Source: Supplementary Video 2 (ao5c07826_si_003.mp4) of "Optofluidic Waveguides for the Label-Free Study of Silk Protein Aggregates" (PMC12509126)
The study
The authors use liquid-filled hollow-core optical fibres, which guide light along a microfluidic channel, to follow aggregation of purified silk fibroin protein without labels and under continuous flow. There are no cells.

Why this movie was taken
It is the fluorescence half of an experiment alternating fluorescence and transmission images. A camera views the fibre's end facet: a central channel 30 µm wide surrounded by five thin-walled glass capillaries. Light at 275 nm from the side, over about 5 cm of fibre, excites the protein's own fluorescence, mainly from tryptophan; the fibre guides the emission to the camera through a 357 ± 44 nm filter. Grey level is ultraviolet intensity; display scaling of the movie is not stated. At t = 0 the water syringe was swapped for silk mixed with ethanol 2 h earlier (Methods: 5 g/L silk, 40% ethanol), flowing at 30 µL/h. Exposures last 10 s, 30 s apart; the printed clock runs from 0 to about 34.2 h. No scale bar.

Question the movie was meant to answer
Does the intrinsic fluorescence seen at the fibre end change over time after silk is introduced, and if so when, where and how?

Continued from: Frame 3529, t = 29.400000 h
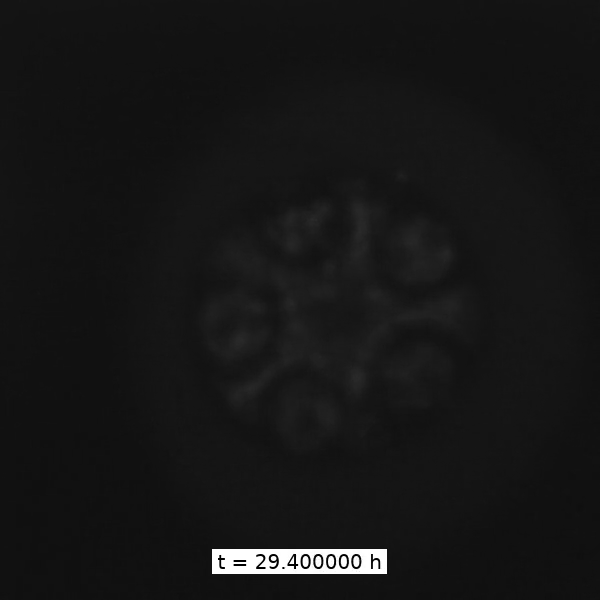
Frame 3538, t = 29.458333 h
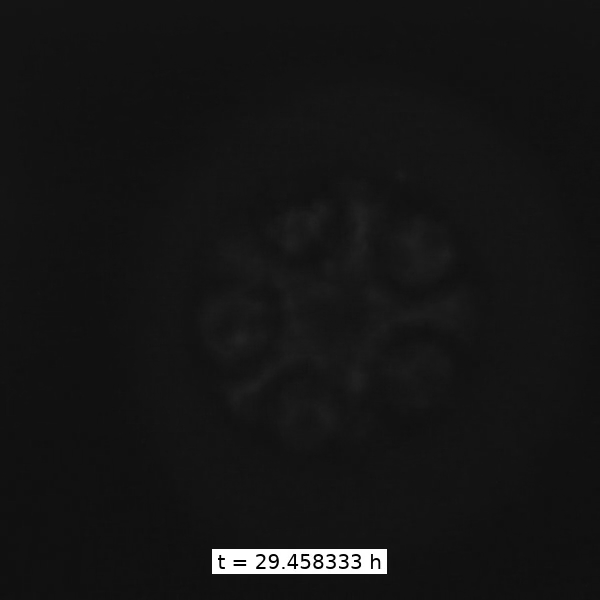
Emission suddenly falls by about 35% across the whole fibre within 3.5 min, and the evenness of the drop points to the illumination or detection more than to fibroin. The five capillaries, the gaps, the margin patches and even the glow in the solid glass outside the hollow structure all lose nearly the same fraction. The fine pattern in the channel and capillaries stays the same at lower contrast, so no attached material needs to have moved or detached. A weaker 275 nm lamp, or a change in exposure or collection, would do this most simply.

Fibroin could still be involved. Protein-poor liquid filling the illuminated length would dim everything, but silk's own arrival was spread over tens of minutes, so an equally uniform fall this fast would be surprising. Blocked flow would leave trapped protein to bleach gradually, not in one step, and a fresh aggregate or gel should have altered the pattern. A large alignment shift is unlikely because all outlines stay in place. β-sheet assembly remains untested.

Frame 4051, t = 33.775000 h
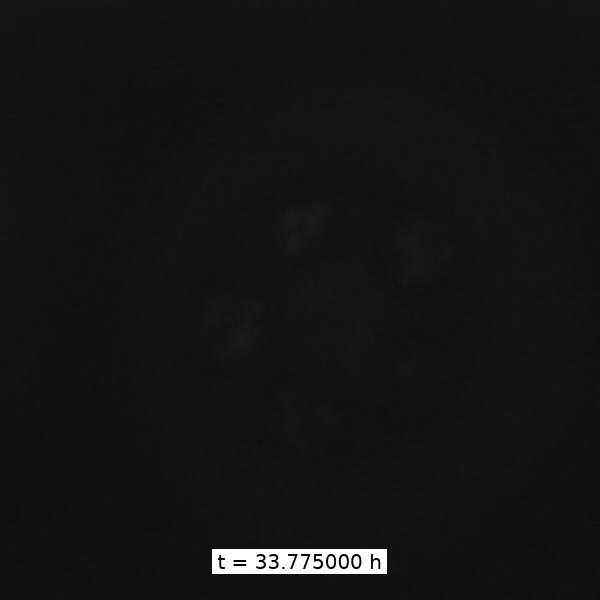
Fibroin emission now sinks almost to background, and the loss is uneven. After the drop at 29.46 h, little changes until about 30.2 h. The gaps and channel margins then fade gradually and are barely discernible by 33 h, losing about 90% or more. Patches inside three capillaries hold until about 31–31.6 h, then weaken but survive, ending about as bright as the glow inside those capillaries before silk arrived. A weaker lamp alone should dim everything in proportion, so it does not explain this fade.

The dark centre of the channel behaves differently: it reaches its minimum at about 32.3 h, then regains a faint, broad glow by 33.4 h. This resembles the background light seen before silk, at about a fifth of its strength, so fluorescence from the channel has probably almost gone and some residual light is passing more easily.

Intact fibroin, now about 35.8 h past mixing, may have become scarce in the open channel. Slow bleaching in stalled liquid, protein lost upstream, or an emptied syringe after a nominal 1 mL would fit. Heavy scatter in the core also fits, because the surrounding glass still glows above its starting level. The capillary patches may be held gel, trapped protein or guided background. Fading fluorescence does not demonstrate β-sheet assembly.

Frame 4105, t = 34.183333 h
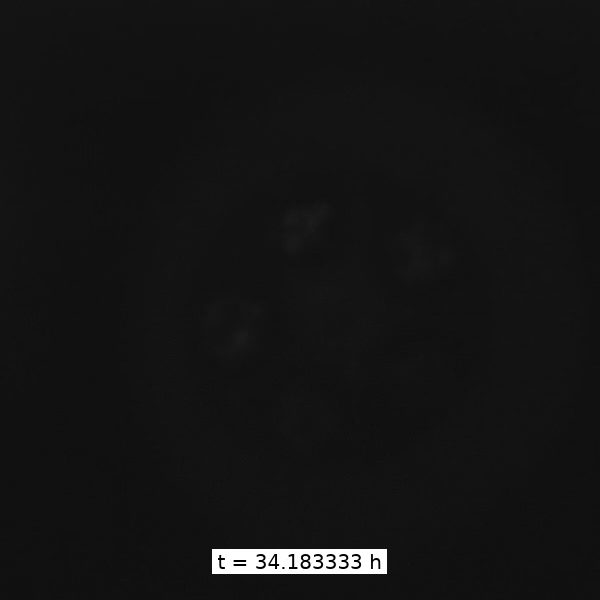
Fibroin fluorescence shows no clear further change over these last 25 min. The central channel and the gaps stay barely above background, and the weak patches in three capillaries keep their places and shapes, with differences no larger than the flicker between exposures. No recovery appears, although about 12 µL is nominally pumped, so fresh, strongly emitting fibroin is probably not reaching the illuminated length, or its light is not reaching the camera. With the signal so near its floor, a slow continuing loss would be hard to see.

The surrounding solid glass keeps a faint, steady glow that was not there before silk arrived. Some protein emission may therefore still be produced and scattered out of the channel, though scattered lamp light would look the same. The surviving capillary patches could be fibroin held as gel, or background light, which was about as strong in those capillaries at the start. Blocked flow with bleached tryptophans, protein lost upstream, an emptied syringe and heavy scatter all remain possible, and β-sheet assembly is still untested at about 36.2 h past mixing.

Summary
Fibroin carries its own reporter: 275 nm light excites its aromatic residues, and the fibre guides mainly tryptophan emission to the camera. The signal therefore depends on protein amount, tryptophan state and light guiding. Emission was near background at first, rose clearly by 0.875 h as silk probably displaced water, and kept rising, more slowly after about 1.1 h, to a peak at about 2.15 h. The capillary crescents and fringes then faded, mostly by 5 h, while the channel kept its glow. In the paired ultraviolet transmission movie, light through the channel fell to about 2% by 2.45 h. Together these suggest scatter or absorption along the fibre, from aggregates or a wall film, more than protein loss. At about 4.05 h, one capillary became mottled within 3.5 min and stayed so. Fixed bright patches stood out at the channel margins, increasingly from about 8–12 h, and the channel became grainy. The channel centre dimmed slowly after about 5 h and much faster from 16 h, ahead of its margins and the capillaries. At 29.46 h everything dropped together by about 35%; from about 30.2 h emission faded unevenly almost to background.

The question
The movie clearly shows that fluorescence changes, when and where, but only partly shows how. Compared with 0 h, the 1.63 h frame shows the rise, strongest as crescents in all five capillaries and modest in the channel. By 7.82 h, guided structure is mostly lost, one capillary is mottled, and the channel still glows. At 24.91 h, margin patches surround a channel centre that has lost about two thirds of its 7.82 h emission. At 34.18 h, mainly weak patches in three capillaries remain. Aggregation is a reasonable explanation for the loss of guiding and transmission after 2 h, but these images cannot separate protein concentration, tryptophan quenching or bleaching, and guiding. They do not test β-sheet formation.

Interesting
1. The channel ends at about a fifth of its brightness before silk arrived, yet the surrounding glass glows more than at the start. Protein loss alone should return the starting level, and the 35% drop at 29.46 h is too small to account for the difference, so material in the fibre may be absorbing light or scattering it out of the core. Confidence: moderate for optical loss, low for aggregates as its cause. Test: a lamp monitor, a water flush, and light scattering or turbidity of the effluent.

2. Persistent material appears suddenly at one capillary, and a neighbouring margin patch brightens in a step at about 9.5 h; other patches emerge slowly. Preformed fibroin fragments may lodge where flow is slow or glass is rough, and then seed further deposition. Confidence: moderate for attachment, low for seeding or fibroin identity. Test: repeat fibres, passivated glass, ethanol-only controls, and Raman or thioflavin T imaging of the facet.

3. The drop at 29.46 h is nearly proportional everywhere, including the solid glass, and leaves the fine pattern intact. It may be a lamp or detection change rather than a fibroin event, unlike the uneven fade that follows. Confidence: moderate. Test: log lamp power, exposure, pressure and flow; stop flow deliberately early on and shutter the excitation to see whether bleaching reproduces the later fade.

